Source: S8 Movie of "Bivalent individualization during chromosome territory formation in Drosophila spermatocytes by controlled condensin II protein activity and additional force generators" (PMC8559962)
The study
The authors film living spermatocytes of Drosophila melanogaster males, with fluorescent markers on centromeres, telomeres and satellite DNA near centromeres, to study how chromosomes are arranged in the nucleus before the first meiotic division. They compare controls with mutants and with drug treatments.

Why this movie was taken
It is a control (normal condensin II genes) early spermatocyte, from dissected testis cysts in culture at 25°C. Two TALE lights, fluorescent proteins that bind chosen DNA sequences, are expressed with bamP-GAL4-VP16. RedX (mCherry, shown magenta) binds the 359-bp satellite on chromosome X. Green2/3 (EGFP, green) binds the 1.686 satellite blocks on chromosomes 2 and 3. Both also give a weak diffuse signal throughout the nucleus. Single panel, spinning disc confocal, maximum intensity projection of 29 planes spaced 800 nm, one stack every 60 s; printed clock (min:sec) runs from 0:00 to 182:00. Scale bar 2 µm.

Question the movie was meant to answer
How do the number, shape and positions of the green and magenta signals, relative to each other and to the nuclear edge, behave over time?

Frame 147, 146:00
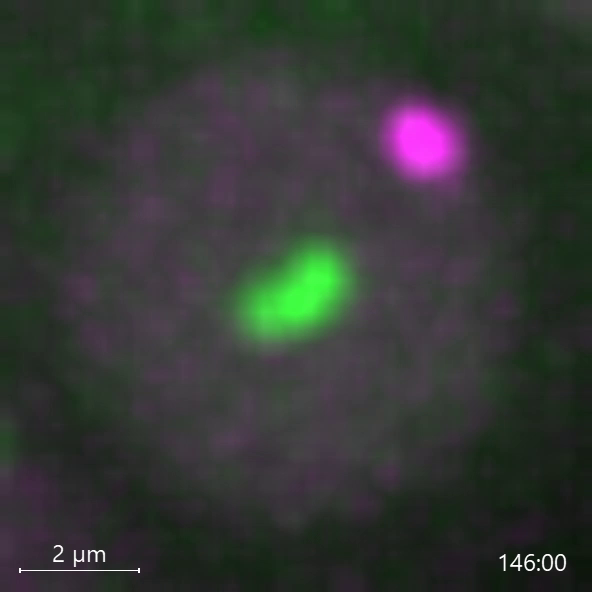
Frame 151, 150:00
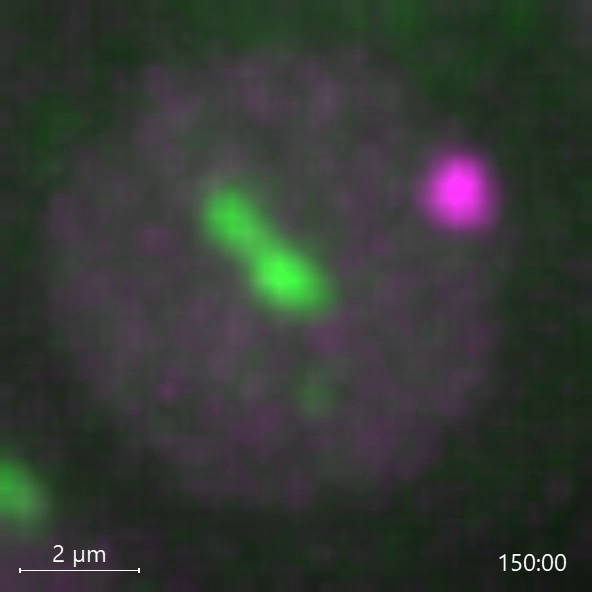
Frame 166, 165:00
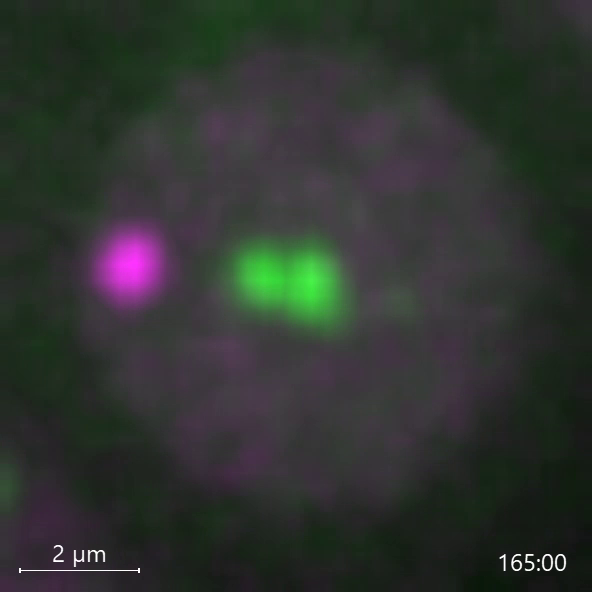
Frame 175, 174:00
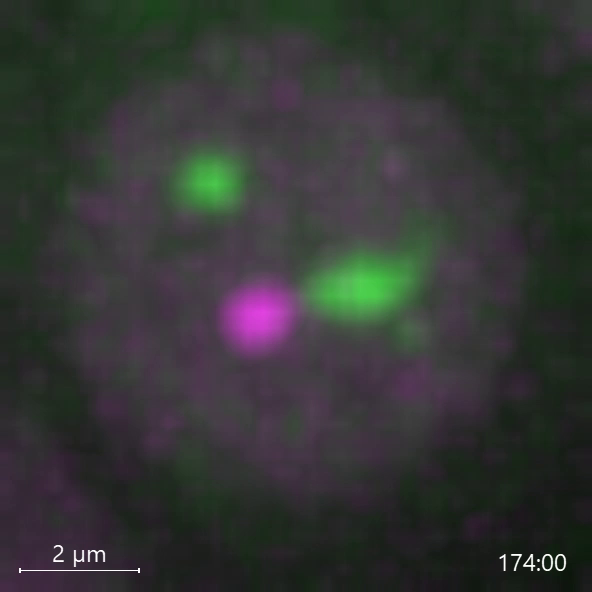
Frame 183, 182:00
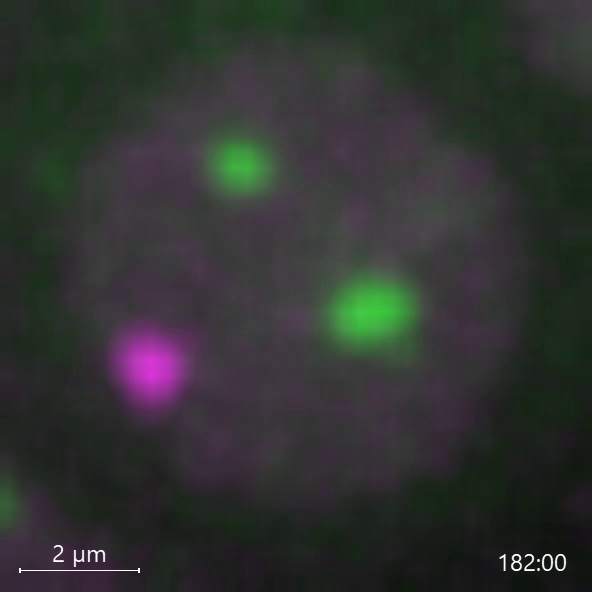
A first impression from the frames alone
A satellite strand detaches from the smaller body and retracts into the larger one. Seen: a dim Green2/3 strand spans the gap to 170:00. At 171:00 only a stub is left on the larger body, pointing toward the smaller, round body, and it is gone by 174:00. The strand was weakest next to the smaller body. Inference: the tether gave way at one end, so most of its satellite DNA probably belongs to the larger body's chromosomes. That would fit a DNA or protein link between non-homologous satellites being resolved under tension, perhaps by topoisomerase II with condensin II. Thinning below detection is an alternative.

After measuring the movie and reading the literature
Satellite DNA strand lets go at one end
In one fly sperm-precursor cell, as a cluster of repetitive DNA split in two, the thin visible strand between the halves faded first beside the smaller half and the rest merged into the larger one.

This rests on one event in one control cell. Three things the first reader inferred cannot be tested here: which chromosome owned the strand (one colour marks both), whether it was under tension (one frame a minute, projected), and whether topoisomerase II or condensin II resolved it. No second control movie exists.

Before meiosis the satellite-rich regions of chromosomes 2 and 3 are clumped and must separate. From 167:00 to 170:00 a dim bridge joins the two bodies, 17-31 grey levels over nucleoplasm against a null limit of 9-13. At 171:00 the signal beside the smaller body halves, from 27 to 13, then drops to background, while the end on the larger body stays bright. A faint remnant at 171:00 is possible, but stacking all frames from 172:00 leaves none: 5.4 toward the larger body, 5.2 in other directions, 30.5 before. The stub shortens from 1.8 to 0.9 µm over four minutes.

One part of the report is wrong. While intact, the strand was not weakest beside the smaller body; its dimmest point lay 52-77% of the way to the larger one, and at 168:00 the taper came off the smaller body. The smaller body's signal share falls from 0.41 to 0.36, with the best step at the parting. That fits merging into the larger body, but one later frame disagrees, the share was already drifting down, and the shift test is only 1 in 16. The smaller lobe may have given up its own or mixed satellite, so ownership stays open.

Tension is not shown. The bodies part from 1.95 to 3.05 µm while joined, then stay near 3.1 µm. Tails extend and withdraw in this cell without splitting, so the stub needs no snap. A link of unlabelled DNA could persist, and faint specks here do part and rejoin.

In two mutant movies the completed event is absent: one re-fuses and is still bridged at its end, one only stretches in the frames sampled.

The source prints the strand in Fig 6C at 2:47 and 2:49, then jumps to 3:02. S8D shows apparently the same cell and skips the event too; its latrunculin row has a long strand, then a tail on the larger body, suggestive but not timed. The text describes stretching, connections and bridged dots. The nearest other paper has threads of this satellite between chromosomes 2 and 3 with ectopic Prod, fixed. What is left as new is small: which end faded, and where the strand went, once.

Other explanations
1. Thinning below detection with a residual link, about 20%. FOR: in single frames a thread about half as bright could be missed; frame 172 may keep a faint remnant; in this cell a dim speck stands apart from the larger body at 162:00-167:00 and is later seen against it, and another rejoins at 45:00-47:00, so invisible links or loose pieces occur. AGAINST: stacking frames 173-183 leaves no excess near the small body, 5.4 against 5.2 median elsewhere and 30.5 before; the bodies stay apart to the end. A link of unlabelled DNA would not be seen by any test here.
2. Ordinary tail extension and withdrawal, seen in this cell without splitting (41:00-47:00, 148:00-155:00). Explains the stub's shortening without recoil; about 60% as a contributor, compatible with the main reading.
3. Projection, tilt or focus artefact, about 5%: depth loss could dim one end, but the small body itself stays bright in frame 172. The signal share is from a processed maximum projection and is not DNA mass.
4. Marker-induced bridging, under 10%: ectopic Prod makes threads of this satellite between chromosomes 2 and 3. Against: Green2/3 dots coincide with 1.686 FISH (S7 Fig) and dot numbers agree with FISH without the marker. Threads in marker-free cells were not tested.
5. Snap of a loaded tether: neither shown nor excluded at 60 s sampling.

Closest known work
PMC8559962 (source; opened) is nearest: same cell, stretching, connection and splitting.
PMC6382350 (opened) is the nearest other paper: Prod- and AATAACATAG-positive threads join chromosome 2 and 3 territories in fixed spermatocytes with ectopic Prod, and Prod threads appear in prophase neuroblasts. Same kind of thread between the same chromosomes; static, made by ectopic protein, no parting seen.
PMC5957525 (opened by keyword): D1/HMGA1 satellite threads between heterologous chromosomes, fixed early mitosis.
PMC4207608 (opened by keyword): topoisomerase II needed to separate heterochromatic regions in female meiosis.
PMC9359577 (opened by keyword): dispersive forces in territory formation; no strand parting found.
PMC2562520 (abstract only): Cap-H2/Cap-D3 and territories, anaphase bridges.
Left as new: the end-specific fade and merging of the strand into one body, in one cell.

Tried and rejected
- Watershed split gave a larger drop (about 0.40 to 0.32) but gave half the strand to the small body while joined; replaced by fixed discs.
- p = 0.002 in a check treats frames as independent; the circular-shift test gives only 1 of 16.
- The random-segment null in a check ran into bright bodies (95% up to 23) and was replaced by other directions.
- Near-small path shows small excesses over other directions in frames 180 and 182-183; the stack shows none.
- Reach values for frames 168 and 171 include the joined body; not used.
- Isolated threshold-level peaks in a check were not counted as specks.
- Spacing found no recoil; at 1 min in projection this does not prove low tension.
- S10 bridge minima reach 24-26 (frames 327-328, 358), like this strand, but do not reach background in frames with two resolved bodies in 286-361, and bodies re-fuse up to frame 352.

